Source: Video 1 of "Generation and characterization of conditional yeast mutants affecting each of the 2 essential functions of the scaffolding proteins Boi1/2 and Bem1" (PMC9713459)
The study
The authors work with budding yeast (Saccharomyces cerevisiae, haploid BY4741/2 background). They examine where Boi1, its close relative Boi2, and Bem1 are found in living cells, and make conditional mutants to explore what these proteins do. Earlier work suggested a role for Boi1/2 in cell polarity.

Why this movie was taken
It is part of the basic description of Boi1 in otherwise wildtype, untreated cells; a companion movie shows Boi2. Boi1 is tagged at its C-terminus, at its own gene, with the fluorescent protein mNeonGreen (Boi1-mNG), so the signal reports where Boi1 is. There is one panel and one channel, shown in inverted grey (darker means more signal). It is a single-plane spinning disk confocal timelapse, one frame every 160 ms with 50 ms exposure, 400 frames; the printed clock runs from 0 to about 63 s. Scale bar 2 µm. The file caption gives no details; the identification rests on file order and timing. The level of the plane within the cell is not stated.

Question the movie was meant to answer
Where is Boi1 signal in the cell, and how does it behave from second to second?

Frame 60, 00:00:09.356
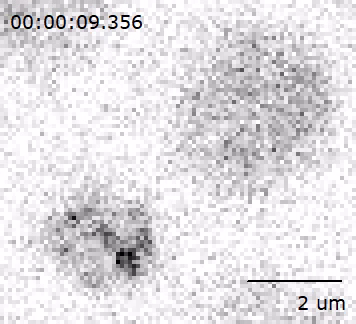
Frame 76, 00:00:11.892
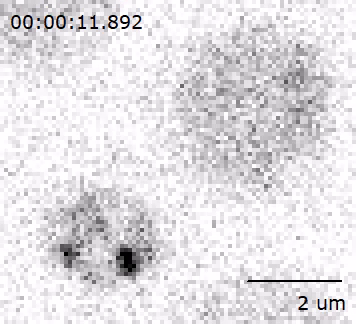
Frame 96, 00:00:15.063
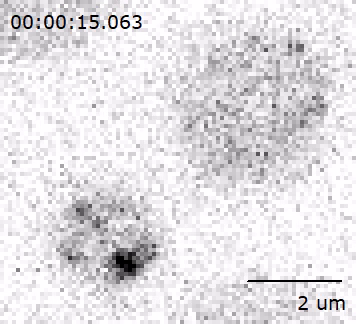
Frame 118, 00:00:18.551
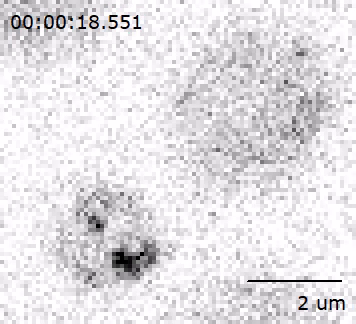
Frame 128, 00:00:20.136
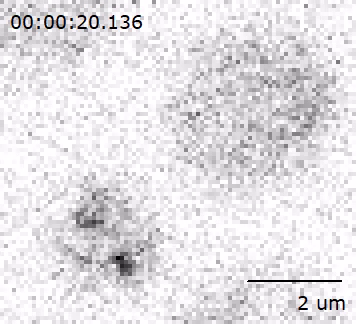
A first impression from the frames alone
Boi1 alternates between a several-patch state and a single dominant focus, and the winner changes sides within a minute. Seen: from 0 to 7 s Boi1 lies in several comparable patches. From about 9 to 20 s one lower right focus dominates. Around 32-42 s Boi1 is again spread over several weaker sites and a band. From about 43 to 49 s one upper left focus dominates, nearly as dense as the first despite bleaching, then spreads. Known: Cdc42 polarity clusters can compete for shared components and can relocate. Inference: the whole sequence looks like repeated coarsening and dispersal, possibly a wandering or two-site polarity state on a scale of tens of seconds. Only one switch is seen, so oscillation is not shown. The sites sometimes rise together, and this profile probably moves in focus, so two membrane areas entering the plane in turn remains a strong alternative.

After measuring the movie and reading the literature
One Boi1 spot outlasts the paper's short-lived patches
In one yeast bud the polarity protein Boi1 was brightest at one fixed spot for about half a minute and then at another about 1.3 µm away; this happened once, the spots overlap in time, and they look more like separate long-lived patches than like one spot winning a contest, although movement of the cell through focus could not be excluded.

The biology can be tested only so far: this is one Boi1 bud, in one plane, with one marker and one handover. No z-stack or second fast Boi1 movie exists among the files, so cause is untested.

The small profile is a bud about 2 µm across, with Boi1 on its membrane. The pixels confirm that brightness passes from a lower right site, leading for about 27 s from 8 s, to upper left sites, leading from 39 s. They lie 1.3 µm apart.

'Alternates' goes too far. The leading site never holds more than about 22% of the bud signal. The supposed dispersed interval still contains the lower right focus, which stays in place for 27-39 s under six of six tracker settings. The upper left site is less secure: 22-24 s in five settings, broken up in the sixth.

Competition for a shared pool predicts that one site gains what others lose. The sites are anticorrelated (r -0.64), and the rest of the bud does fall a little as the first site rises. But sites were chosen after the fact; about 5% of similarly spaced pairs do as well, and phase-randomised traces give p = 0.07. Two independent slow sites reach that value in 8% of simulations. When the upper left focus rose, the rest rose too. Focus is the serious rival: bleach-corrected bud signal dips near 33 s and recovers at 45 s, and the neighbouring cell's profile also shrinks. Signal outside the foci does not swing with them, which argues against simple tilt only.

The more useful finding is persistence of the lower right site. The paper gives Boi1 patches a mean life of 9 s, with plotted points up to about 15.5 s. Its Fig. 1f, from this video, arrows a minor patch for 8.4 s beside the unmarked dark focus. Random 9 s patches linked by the tracker never reached 38.7 s in 180 simulated movies, although replacement at a preferred site remains possible. Boi2 has sites of at least 28 s in two of two movies. Long Boi2 patches are already proposed to explain vesicle-tethering hot-spots (PMC9671497). What is left as new is small: one long Boi1 site and one handover.

Verdict: the handover is seen; competition and oscillation are not supported. Separate long-lived sites with staggered timing, perhaps modulated by focus, explain it best, at about 60%.

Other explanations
1. Focus or cell movement as main cause (about 28%). FOR: bleach-corrected bud signal falls to 63% of its start at 33 s, returns to 94% at 45 s and falls again; the profile goes hollow at about 32-36 and 50-55 s and is filled at 40-44 s; the neighbour's radius shrinks from 19 to 17.4 px and its centre shifts about 2 px. AGAINST: non-focus signal in the two halves does not follow the foci (asymmetry r -0.09); neighbour asymmetry r is -0.6, but 0.06 after linear detrending; sharp-phase spot widths are similar, sigma about 0.13-0.14 µm, though fits vary widely at other times. The deciding test, fast z-stacks, cannot be run.
2. Competition for a shared pool or relocation of one polarity cluster (about 8%). FOR: the anticorrelations and the modest loss elsewhere during LR's rise; Boi1 binds Bem1 and its PH domain is reported to bind Cdc42. AGAINST: rest and total rise with UL; top share only about 20%; overlap in time; single event.
3. Oscillation (about 1-2%): one handover cannot show it.
4. One patch sliding LR to UL (about 2%): kymograph shows fading at LR and separate growth at UL, with a transient band at 38-42 s.
5. Noise or bleaching (under 1%): neighbour tracks at most 4.1 s.
For long lifetime alone, replacement of patches at a preferred site is NOT excluded; the simulations only disfavour random replacement.

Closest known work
NEAREST: PMC9671497 (Gingras 2022, opened). Boi2 patches median 16.5 s, longer than Bni1 patches (mean 6.4 s), suggested to explain transient vesicle-tethering hot-spots. Same: fixed bud-membrane patches outlasting single vesicle events. Left as new: a Boi1 site of 27-39 s in one bud, and one handover of brightness.
PMC9713459 (source, opened): same movie, short-lived patches; no long site or handover reported.
PMC4728132 (Wu 2015, opened): Bem1/Cdc42 clusters compete before budding and winners may fluctuate or relocate. Differs in stage, marker and true single winner.
PMC8116050 (Chiou 2021, opened): competition versus coexistence of polarity sites; oscillation by Cdc24 negative feedback. Differs in stage and marker.
PMC10569529 (not opened, abstract opening only): relocation of the mating polarity site.

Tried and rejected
Negative correlation as proof of competition: sites chosen post hoc, p about 0.05-0.07, and 7.9% of independent slow pairs do as well. Fixed visible pool: failed at UL's rise. Oscillation: one event; the positive lagged correlation (0.77-0.86 at +28 to 32 s) is one peak following another. Simple tilt: diffuse asymmetry does not follow, but focus is not excluded. Sliding: not seen. Noise: neighbour control. Tracker chaining: simulations. My first claim of two robust long-lived Boi1 sites: narrowed to LR, since UL fails one of six settings. My first claim that S4 lacks long sites: withdrawn.

